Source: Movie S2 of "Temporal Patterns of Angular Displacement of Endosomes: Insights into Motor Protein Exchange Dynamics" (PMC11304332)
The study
The authors use dark-field microscopy with a rotating linear polarizer to follow position and 3D orientation of single gold nanorods inside endosomes of living U2OS cells, as a readout of motor-driven transport.

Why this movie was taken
It shows the method on one endocytic vesicle. The transferrin-coated nanorod, taken up by endocytosis, is the bright spot (orange circle); cells were imaged at the lamellipodium. No inhibitor is mentioned for this movie. Left: dark-field image with clock and x and y intensity profiles (axes in µm). Middle: trajectory (scale bar 2 µm) above scattering intensity; red marks stretches classified as pause, blue as run. The polarizer turns at 360° per second, so intensity is expected to oscillate about twice per second. Right: azimuthal (green) and polar (purple) angles computed from that oscillation; pale line, raw estimate; dark line, mean level between computed change points. Acquired at 85 Hz, played in real time, about 15 s.

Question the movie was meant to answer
How do the position and the two orientation angles of one endosome change over time, and how do they relate to its pause or run state?

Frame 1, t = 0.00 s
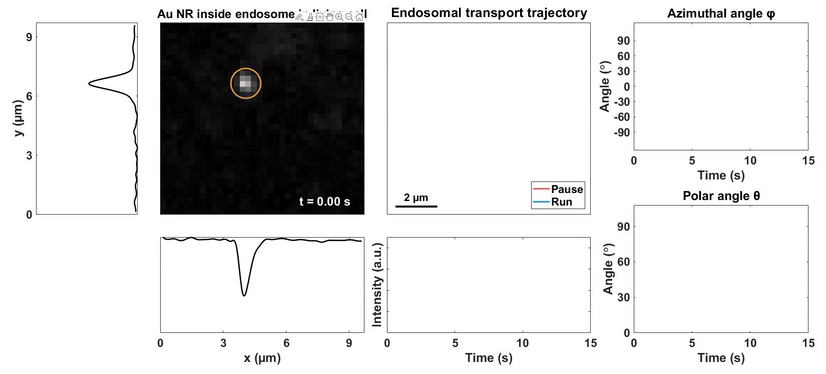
A U2OS cell has taken up a transferrin-coated gold nanorod, most likely by transferrin receptors and clathrin-coated pits, and now carries it inside an endosome at the thin cell edge. In other cells, such endosomes are pulled along microtubules by kinesins, mostly toward the periphery, and by dynein toward the cell centre. Runs alternate with pauses, when motors detach or oppose each other, or when the vesicle meets a filament crossing, a tether or crowded cytoplasm.

The rod scatters most strongly along its long axis, so its brightness through the turning polarizer reports its azimuthal and polar angles. These stand for the endosome's own rotation only if the rod is held firmly to the membrane, probably by several transferrin–receptor bonds; a loose rod could tumble inside the lumen. The experiment asks whether motors and tethers constrain rotation differently during runs and pauses.

At this first instant the endosome appears as one compact scatterer, with a single peak in each profile near x = 4 µm and y = 6.6 µm, well above the weakly scattering cytoplasm around it. The spot is diffraction-limited, so it gives position but not vesicle size. With no track, intensity or angle history yet, the endosome's motor state and orientation are still unknown.

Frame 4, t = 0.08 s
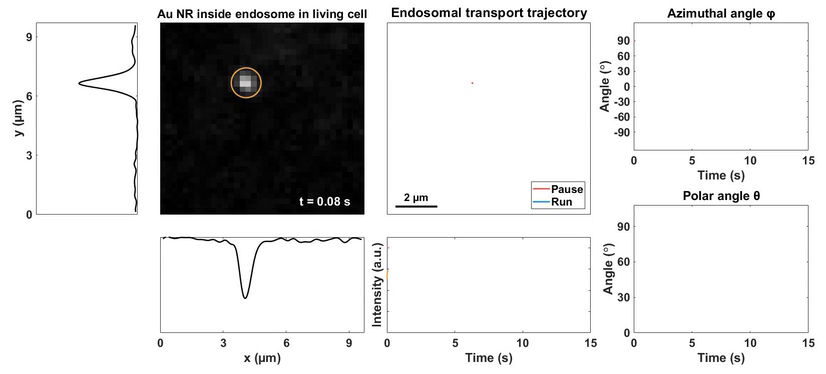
The endosome stays where it was over these 80 ms, its peaks still near x = 4 µm and y = 6.6 µm and its track no more than a dot. This does not yet show a pause. In other cells, kinesin or dynein moves endosomes at roughly 1 µm/s, so even an active run would carry this one only about 80 nm, a fraction of a camera pixel here. A held vesicle and one just starting to move would look alike.

The nanorod scatters slightly more strongly than at the start, but the polarizer has turned only about 29°, roughly a sixth of one intensity cycle. The change is small and could come from the polarizer alone, with the rod fixed, so it is no evidence that the endosome rotated. Neither angle has been plotted yet, probably because the calculation needs more of the oscillation.

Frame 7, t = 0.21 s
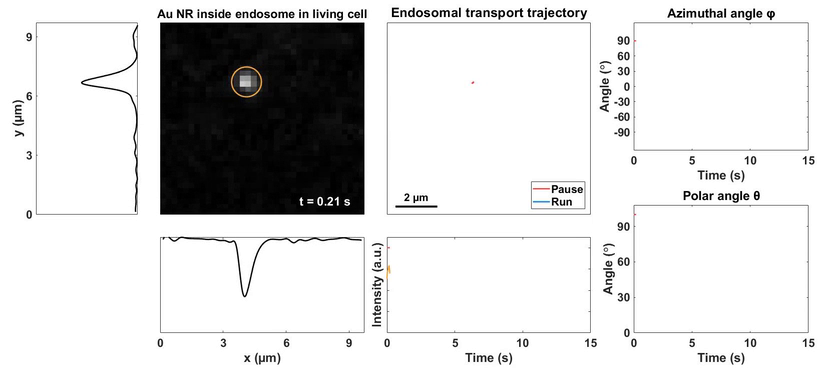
The endosome is now in a pause by the authors' classification, the first motor-state call of the movie. Its track has lengthened only slightly, with a net shift of roughly 0.1 µm, about a fraction of a camera pixel. The pause call probably draws on the longer track, because 0.2 s alone cannot separate a held vesicle from a slow start. A small shift like this would fit a vesicle jiggling on a compliant link, such as opposing motors, a tether or the surrounding cytoskeleton, but nothing here tells these apart.

The nanorod's scattering rises slightly and falls back. The polarizer has turned about 76°, roughly 40% of an intensity cycle, so a fixed rod could produce this rise and fall. No angle estimate is visible yet; the marks at the top edge of the angle panels look like pause labels. Whether the paused endosome is also held rotationally remains open.

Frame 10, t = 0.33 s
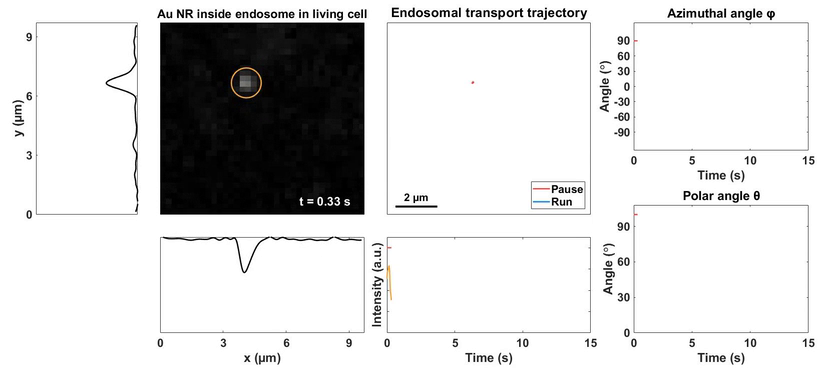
The endosome stays paused, and its nanorod shows the first large change in scattering. Signal at the vesicle falls to a little over half its height at 0.21 s, dropping quickly at first and then more slowly, while the peaks hold near x = 4 µm and y = 6.6 µm and the track remains a dot. A vesicle that dims without travelling fits a rod whose long axis is turning out of alignment with the polarizer. The polarizer has now turned about 119°, and a fixed rod would go from maximum to minimum in 0.25 s, so the slowing fall probably marks the approach to a minimum.

The rod still scatters visibly, which could reflect a tilt out of the image plane, a minimum not yet reached, or scattering from the vesicle itself. Less than one full cycle has passed, so slow rotation of the endosome cannot be excluded. Only pause labels, no angle estimates, appear in the angle panels.

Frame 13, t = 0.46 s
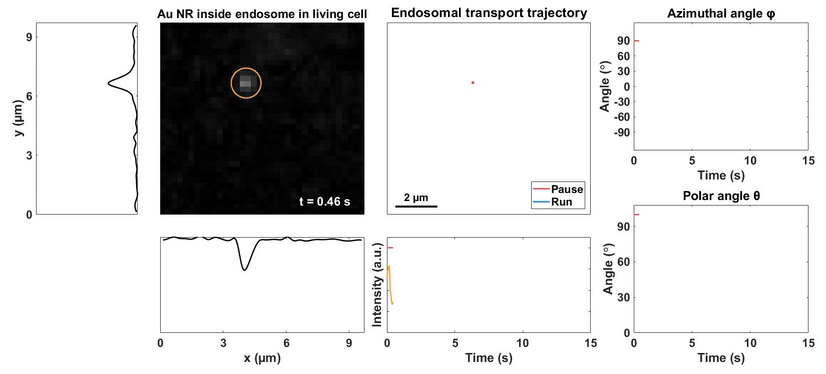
The endosome remains paused, and its nanorod has reached the low point of its scattering cycle. The steep fall ends at about 0.4 s, and the signal then levels off with only small frame-to-frame flicker, while the vesicle holds its position and its track stays a dot. The maximum came at roughly 0.15–0.2 s, so a fixed rod should be dimmest near 0.4–0.45 s, as seen here. This supports the earlier reading of an approaching minimum and fits a rod that rotates little during this half-cycle, though a small or slow turn could still hide in the timing.

The rod clearly still scatters at its dimmest, so an unreached minimum is now a less likely explanation. A tilt of the rod out of the image plane, or scattering from the endosome itself, could leave this remainder. If the rod is held, its signal should climb back to the earlier maximum near 0.65–0.7 s.

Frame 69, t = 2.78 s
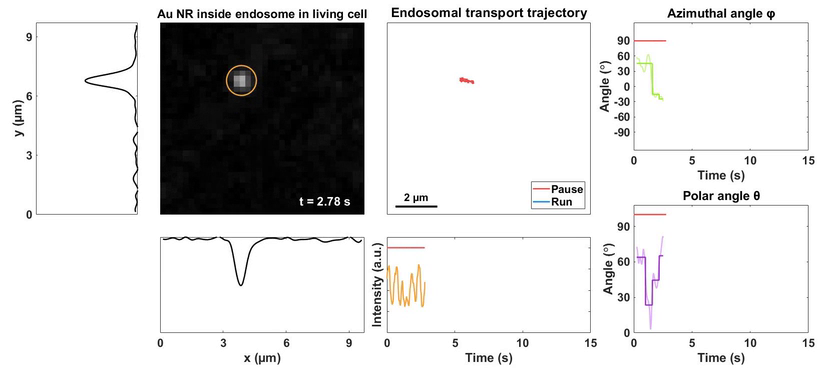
The endosome reorients strongly while still classified as paused, and part of this turning accompanies a short slide along its strip. The signal did return to a maximum near 0.7 s, and the angles hold near 64° polar for about 1 s and 45° azimuthal for about 1.5 s, which supports the earlier held-rod reading. From about 0.6 to 1.4 s the vesicle moves some 0.6 µm at roughly 0.7 µm/s, waits, then returns about 0.4 µm between 2.0 and 2.4 s. Its polar level drops to about 23°, nearly upright, during the outward slide, and recovers through 45° to about 65° with the return. The azimuth switches to about −15° near 1.6 s, then −25°.

The azimuth is poorly defined in a nearly upright rod, and the oscillation almost vanishes near 1.5 s, so part of its ~60° jump may reflect a modest tilt past vertical. A brief motor pull followed by recoil, or by an opposing motor, could explain slide and turn together. Filament movement, or the rod turning on the inner membrane, remains possible.

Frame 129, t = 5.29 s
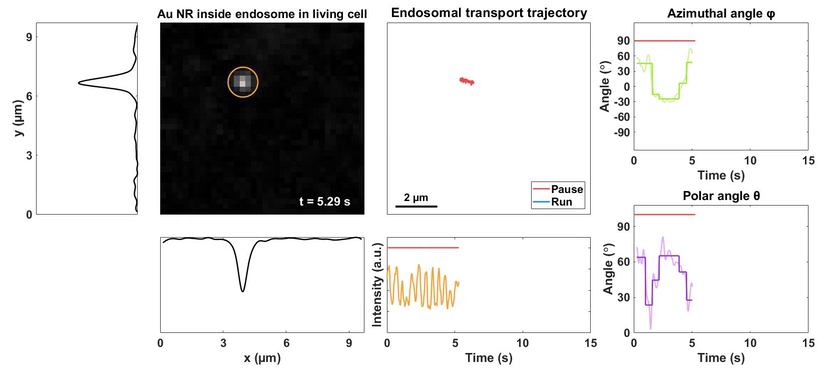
The endosome stays paused but alternates between holding an orientation and turning, and its position follows a different timetable. From about 2.2 to 3.9 s its rod keeps nearly one direction, about −25° azimuthal and 65° polar, with deep, regular scattering cycles. A rod free in the lumen would be expected to tumble within milliseconds, so this hold favours a rod bound to the membrane and a vesicle restrained by motors, a tether or nearby cytoskeleton. During that hold the vesicle still slides about 0.3 µm along its strip and, near 3.4 s, returns 0.4 µm in under 0.2 s, as if recoiling on an elastic link, without turning.

Both angles then step together near 3.9 and 4.5 s, each time with less than 0.1 µm of displacement. The azimuth climbs through about 5° to 47°, close to its starting value, while the polar angle falls through about 50° to 28°. The scattering cycles shrink, as expected for a rod tilting toward upright, although azimuth becomes less certain there. Rocking on a compliant attachment, perhaps as motors bind and release, could explain turning in place, but rod rebinding inside the vesicle remains possible.

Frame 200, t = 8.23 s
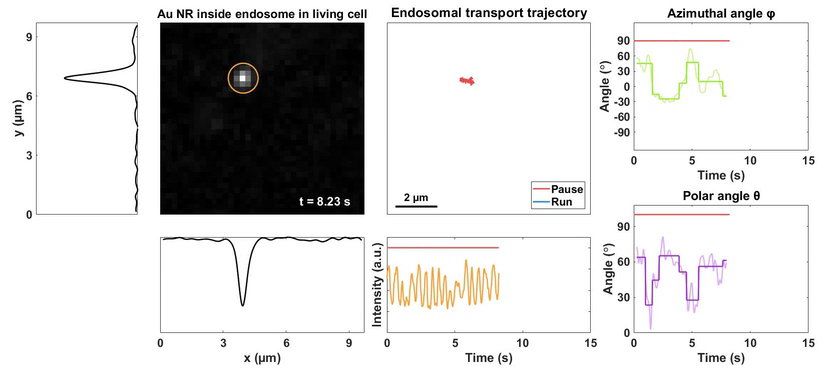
The endosome stays paused but tilts back from near-upright, then turns again toward an orientation it has held before. Near 5.5 s its polar level rises from 28° to about 56° and its azimuth falls from 47° to about 10°, while the scattering cycles deepen again, as expected for a rod lying closer to the image plane. This turn comes with another slide of about 0.3 µm along the strip, undone by about 6.4 s. The 10° level lasts about 2 s, but the raw azimuth swings some 20° around it, so this looks like wobble about a mean, looser than the −25° hold.

Near 7.6 s the azimuth steps to about −20° with only a ~5° polar change and almost no displacement. Because the rod is well tilted, this turn is more trustworthy than the earlier near-vertical jumps. Returning near −25° and 65° suggests a persistent attachment with a few favoured orientations, though rod rebinding could mimic it.

The vesicle has also shifted about 0.3 µm in y, adding a small sideways branch to its track, perhaps a swing on its tether or movement of the filament.

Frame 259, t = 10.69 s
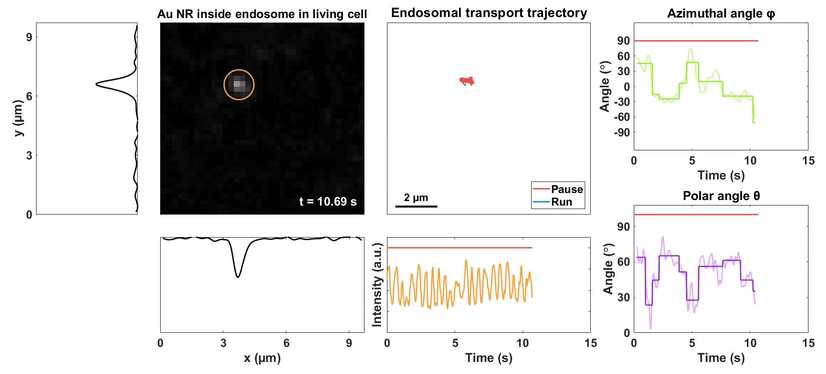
The endosome's long hold gives way to a quick shift that coincides with a turn. The azimuth stays near −20° from about 7.6 to 10.2 s, while the polar level steps from about 61° to 45° near 9.1 s with almost no displacement. The vesicle can therefore tilt while keeping its in-plane direction and its place.

From about 9.4 to 10.3 s it slides some 0.4 µm toward one end of its strip. Between about 10.3 and 10.5 s it then moves roughly 0.3 µm in y, just past its starting height, and nearly halts. At the same time the azimuth steps to about −70° and the polar angle to about 35°. This pairing of shift and turn favours the whole endosome rotating over the rod merely rebinding inside it.

At roughly 1.7 µm/s, the shift could be recoil after a motor or tether let go, or a brief motor pull, or movement of the filament. The earlier sideways swing now looks reversible. The state bars still read pause, but the very tip of the track is already marked as a run, so a departure may be starting. The new azimuth is still provisional, because the rod is more upright and the level has barely begun.

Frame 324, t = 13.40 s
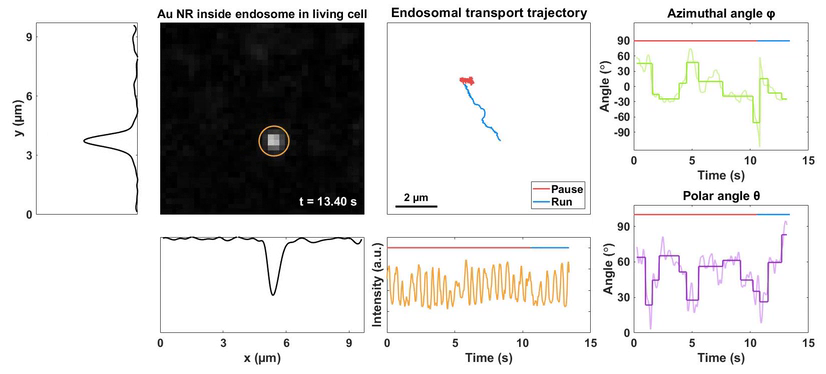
The endosome leaves its pause near 10.6 s and is transported about 3.3 µm by 13.4 s, roughly 1.2 µm/s net, but in bursts. It creeps below 1 µm/s, halts near 11.1–11.3 s, surges at about 2 µm/s until 12.05 s, kinks sideways, almost stops at 12.6–12.8 s, then speeds up again from 13.3 s. This fits kinesin or dynein pulling along microtubules, with obstacles, opposing motors or a track switch at the kink. Without filament polarity the motor cannot be named.

Departure comes with a large turn. The raw azimuth runs one way from −20° at 10.2 s to about −118°, wraps to +57°, which is nearly the same axis, and continues to about −13° by 11.6 s. The rod thus appears to make nearly a half-turn, though it is near-upright around 11 s, where azimuth is least certain. Tether release or motor engagement could swing the vesicle round.

The run does not lock rotation. The polar angle goes from 26° to 60° near 11.5 s, during the surge, and to about 83° near 12.7 s, during the second stall, and the scattering cycles deepen. From 11.5 s the mean azimuth drifts from −13° to −25°, no steadier than in the paused holds.

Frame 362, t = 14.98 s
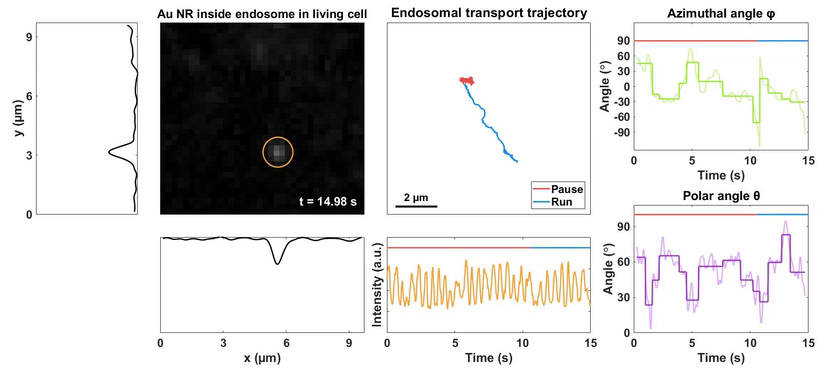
The endosome surges on, reverses and stalls, and then turns in place. It travels about 1.4 µm farther at over 2 µm/s, to near x = 6.2 µm and y = 2.6 µm at about 14.0 s. It then comes back some 0.8 µm at roughly 1.6 µm/s, reaching x = 5.6 µm and y = 3.1 µm by 14.5 s, and stays within about 0.15 µm until the end. The return retraces the outward path to within about 0.1 µm, so opposing kinesin and dynein on one microtubule are a good explanation; together, such motors can reverse vesicles without further regulators in vitro (PMC10662051). Elastic recoil or sliding of the filament is also possible. The authors' run label persists, so "run" here includes a reversal and a brief stop.

Near 13.4 s the polar level falls from 83° to about 51°, while the mean azimuth shifts only from −25° to −31°. That mean hides a turn: the raw azimuth goes from about −7° near 13.6 s to about −50° by 14.4 s and −93° at 14.7 s. The scattering agrees, because the maximum due near 15.0 s is replaced by a minimum. The turn is fastest after travel has stopped, perhaps as motor tension slackens, but the record ends before a new level appears.

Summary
A U2OS cell carries the transferrin-coated nanorod inside an endosome, where motors, tethers and crowded cytoplasm compete to move or hold it. The rod's polarized scattering reports endosome rotation only if the rod is bound firmly to the membrane. Holds of one to several seconds favour this, but do not prove it.

For about 10.6 s the endosome was paused in a strip roughly 0.7 µm long, where it repeatedly slid 0.3–0.6 µm and came back. It held an orientation, turned and held again: near-upright at 1.0–1.6 s and 4.5–5.5 s, and tilted near −25° azimuth and 65° polar at 2.2–3.9 s. Near 10.3 s it shifted about 0.3 µm and began a large turn, apparently close to a half-turn, that continued into the run.

It then travelled about 4.7 µm in bursts and stalls, roughly 1.2 µm/s net until 13.4 s, which fits kinesin or dynein on microtubules. At 14.0 s it reversed, came back 0.8 µm and stalled by 14.5 s. Its polar level varied from 26° to 83° during the run. The raw azimuth turned by about 85° between 13.6 and 14.7 s.

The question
The movie answers this partly. Position and orientation can change independently: the paused endosome turned near 3.9, 4.5 and 7.6 s with less than 0.1 µm of displacement, and slid 0.4 µm back near 3.4 s without turning (5.29 and 8.23 s frames). They can also change together, as in the slides near 1.0, 2.2 and 5.5 s and the departure near 10.3 s. Both angles change in steps between holds, in both states and at broadly similar rates, just under one per second.

This record does not show that running steadies the endosome. Its azimuth varied somewhat more in the steadiest part of the run (11.6–13.3 s) than in the paused holds at 2.2–3.8 s and 7.7–10.1 s. One endosome with one pause–run transition cannot establish a rule, and the mean levels can hide turns, as at the end.

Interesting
1. The endosome turned and shifted near 10.3 s, just before departing, and its run left at a steep angle to the strip it had explored while paused. This could be tether release, or motors engaging a second microtubule at a crossing; in A549 cells a similar cargo made a big turn during a pause before a lateral run (PMC5638882). The timing is fairly clear, the full half-turn is moderately certain because the rod passed near upright, and the cause is a guess. Test: image labelled microtubules and align many departures in time.

2. The paused endosome returned to similar orientations, near −20 to −25° and 60–65°, and twice to near-upright, while sliding back and forth. This suggests a lasting, elastic attachment with a few favoured poses, and motors that may stay engaged in a pause. Confidence is moderate, because rods differing by 180° look identical and upright azimuths are uncertain. Test: longer records, with microtubules depolymerized or motors inhibited, and a second marker on the same vesicle.

3. The endosome reversed along its outward path within a "run", then turned fastest once it had stalled. Opposing motors on one microtubule could reverse it, and lower motor tension could free it to rotate, as suggested for another reversing cargo (PMC5638882). The reversal is certain and the turn fairly so, but the mechanism is not. Test: inhibit dynein or kinesin-1 separately, with filament polarity marked by EB1 comets.

